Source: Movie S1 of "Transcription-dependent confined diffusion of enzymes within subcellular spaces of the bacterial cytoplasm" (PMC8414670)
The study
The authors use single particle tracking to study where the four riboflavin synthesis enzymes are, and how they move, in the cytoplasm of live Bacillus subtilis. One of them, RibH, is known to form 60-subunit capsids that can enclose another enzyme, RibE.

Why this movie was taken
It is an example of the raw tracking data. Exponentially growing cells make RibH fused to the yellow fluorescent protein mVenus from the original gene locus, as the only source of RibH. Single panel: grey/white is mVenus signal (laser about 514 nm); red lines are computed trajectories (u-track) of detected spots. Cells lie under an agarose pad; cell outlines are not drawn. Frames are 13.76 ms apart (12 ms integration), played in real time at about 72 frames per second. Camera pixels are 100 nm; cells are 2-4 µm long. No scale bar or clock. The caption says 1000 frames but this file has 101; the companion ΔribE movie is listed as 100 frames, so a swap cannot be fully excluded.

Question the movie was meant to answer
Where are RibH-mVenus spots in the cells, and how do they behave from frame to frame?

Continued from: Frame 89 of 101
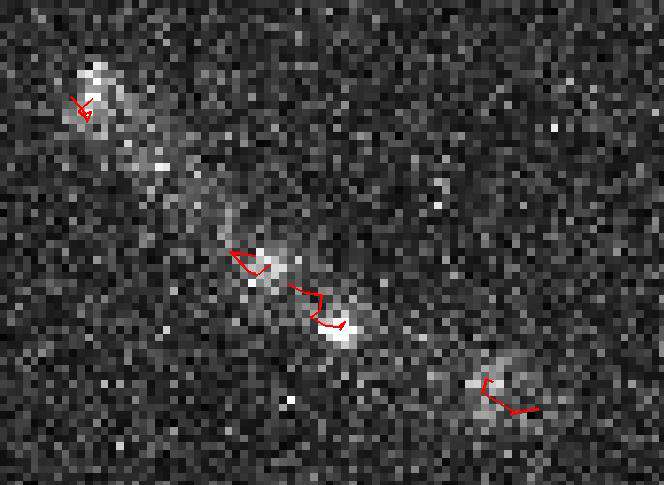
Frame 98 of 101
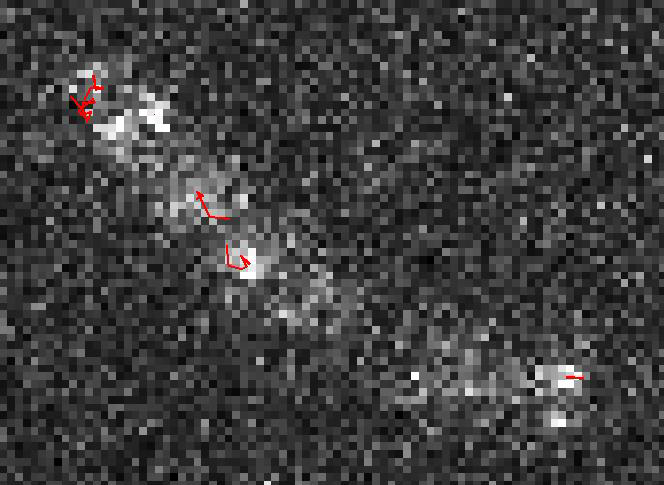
RibH particles keep diffusing slowly over these 124 ms, and the focus left where two neighbours converged now behaves like the slower one. It stays within about 0.3 µm until at least frame 95, although the surviving track had approached in steps of about 0.2 µm. The slow particle may therefore have survived with its identity swapped. Position could also matter: the focus lies only about 0.4 µm from the band's end, where a pole leaves less room, and in other work RibH-mVenus is often confined near poles (PMC9048828). Its track then ends, leaving haze, so bleaching, defocus or blur hides its fate.

At mid-band, the earlier track is lost and two new ones begin. One particle hooks back within about 0.3 µm; the other moves about 0.2 and then 0.35 µm toward the upper end before its focus turns diffuse. The upper-end particle leaves its jitter by roughly 0.3 µm, arguing against lasting attachment, while untracked foci flicker beside it.

In the outer signal, the inward-moving particle turns back and is lost, as random diffusion allows. A focus appears farther out and is tracked for one short step, probably after refocusing.

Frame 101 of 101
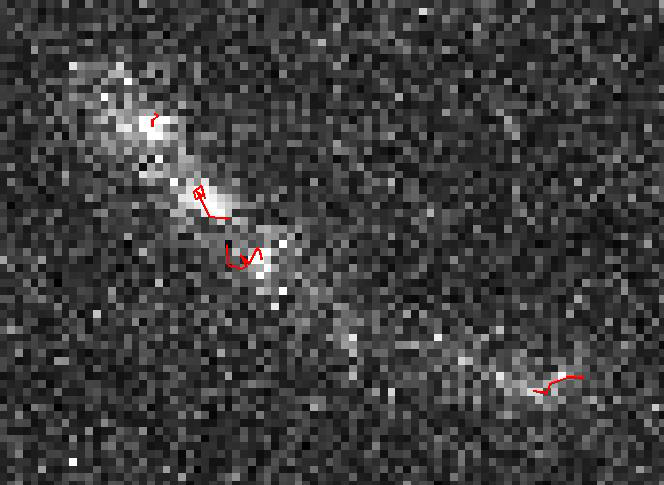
RibH particles are still diffusing at unequal rates when the movie ends. At the upper end, one focus that I described as flickering now gives a track: it stays compact and moves only about 0.1 µm per frame within 0.2 µm, while the older particle beside it is lost. At mid-band, one particle circles within about 0.15 µm, but RibH there sharpens from haze and then stretches into a streak about 0.6 µm long, so a second particle or motion blur makes its position uncertain. The particle below it moves about 0.25 µm and then partly turns back. The outer particle takes three steps of roughly 0.15–0.2 µm, ending about 0.6 µm closer to the band than where its track began.

Over 1.4 s, no particle proved lastingly anchored or steadily transported. RibH diffuses, perhaps briefly hindered by crowding, DNA or a cell end. Step lengths overlap those expected of both capsids and free pentamers, so these tracks cannot say which is moving. Distinguishing them, or testing whether RibE matters, would require many tracks and the ΔribE comparison.

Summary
RibH subunits build 60-subunit capsids that can enclose RibE, probably bringing two riboflavin-making steps close together. Here, RibH-mVenus formed several compact foci amid diffuse signal in a chain about 8 µm long: a band of about 5 µm, then a bend and a notch of low signal, then an outer cell of about 2.9 µm. From the start, RibH particles moved in irregular steps, commonly 0.1–0.35 µm per 13.76 ms frame, with reversals and pauses. An outer focus moved about 0.5 µm to the far end near 0.3 s. A mid-band particle hovered within about 0.4 µm, then wandered over about 0.9 µm along the band and back (about 0.5–0.7 s). An outer particle moved about 1.3 µm toward the band over the same period, while another looped within about 0.6 µm (0.7–0.9 s). RibH signal dipped in both cells near 1.0 s and recovered, probably a shared focus change. Two neighbours of unequal mobility converged near the band's end at about 1.2 s, and the remaining focus lingered there. RibH foci were still present at 1.4 s. Diffusion, perhaps briefly hindered by crowding, DNA or cell ends, fits best; no capsid assembly or fusion was shown.

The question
The movie answers this partly. Averaged over 1.4 s, RibH-mVenus fills the cells unevenly, with zones of higher signal near 1.5, 4.0 and 5.3 µm along the chain and in the middle of the outer cell (7.4 µm). Shallow dips lie between the band's zones, and a deeper notch at 5.7 µm marks a probable cell junction. The dips could be nucleoids or, at the band's middle, a septum; other work finds RibH-mVenus at poles and mid-cell and depleted over nucleoids (PMC9048828). Particles diffuse locally without lasting anchorage or sustained directed transport. Frame 45 shows a hovering mid-band path beside a longer outer one, frame 53 the mid-band particle's return, and frame 67 the most restricted path. The companion ΔribE movie shows what anchorage would look like: in its single field, two foci are tracked in every frame within about 0.1 µm, if its camera pixels are also 100 nm. One field cannot show that losing RibE causes this. Both files hold 101 frames, so frame count cannot settle which strain is which. Mobility here is near 0.5 µm²/s, a rough figure from crowded foci, between the published values for capsids (about 0.35) and pentamers (0.9–1.05; PMC9048828), so the movie cannot say whether foci are capsids.

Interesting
1. Neighbouring RibH particles differed in mobility: one moved about 0.1 µm per frame, another 0.2–0.3 µm (frames 84–89), close to the band's end. They could be a capsid and a smaller assembly, particles with different surroundings, or chance. Confidence is low to moderate. Pooled step distributions, split by distance from the pole, in wild-type, ΔribE and assembly-defective RibH strains would test this.

2. Some foci vanished within one frame. A fully labelled capsid carries up to 60 mVenus copies, so bleaching alone should probably dim it gradually. Abrupt loss suggests defocus, or few fluorophores still active. I am confident of the losses, not the cause. Counting bleaching steps in immobilised particles, with three-dimensional tracking, would separate these.

3. The outer looping particle stayed within about 0.6 µm for about 190 ms (frames 53–67), less than free steps would probably spread it. It lay near mid-cell, over 1 µm from either end, so flanking nucleoids, not a pole, could hem it in. Confidence is low because its focus faded and had close neighbours. Sparse labelling with membrane and DNA markers, compared with simulated diffusion inside real cell outlines, would test this.

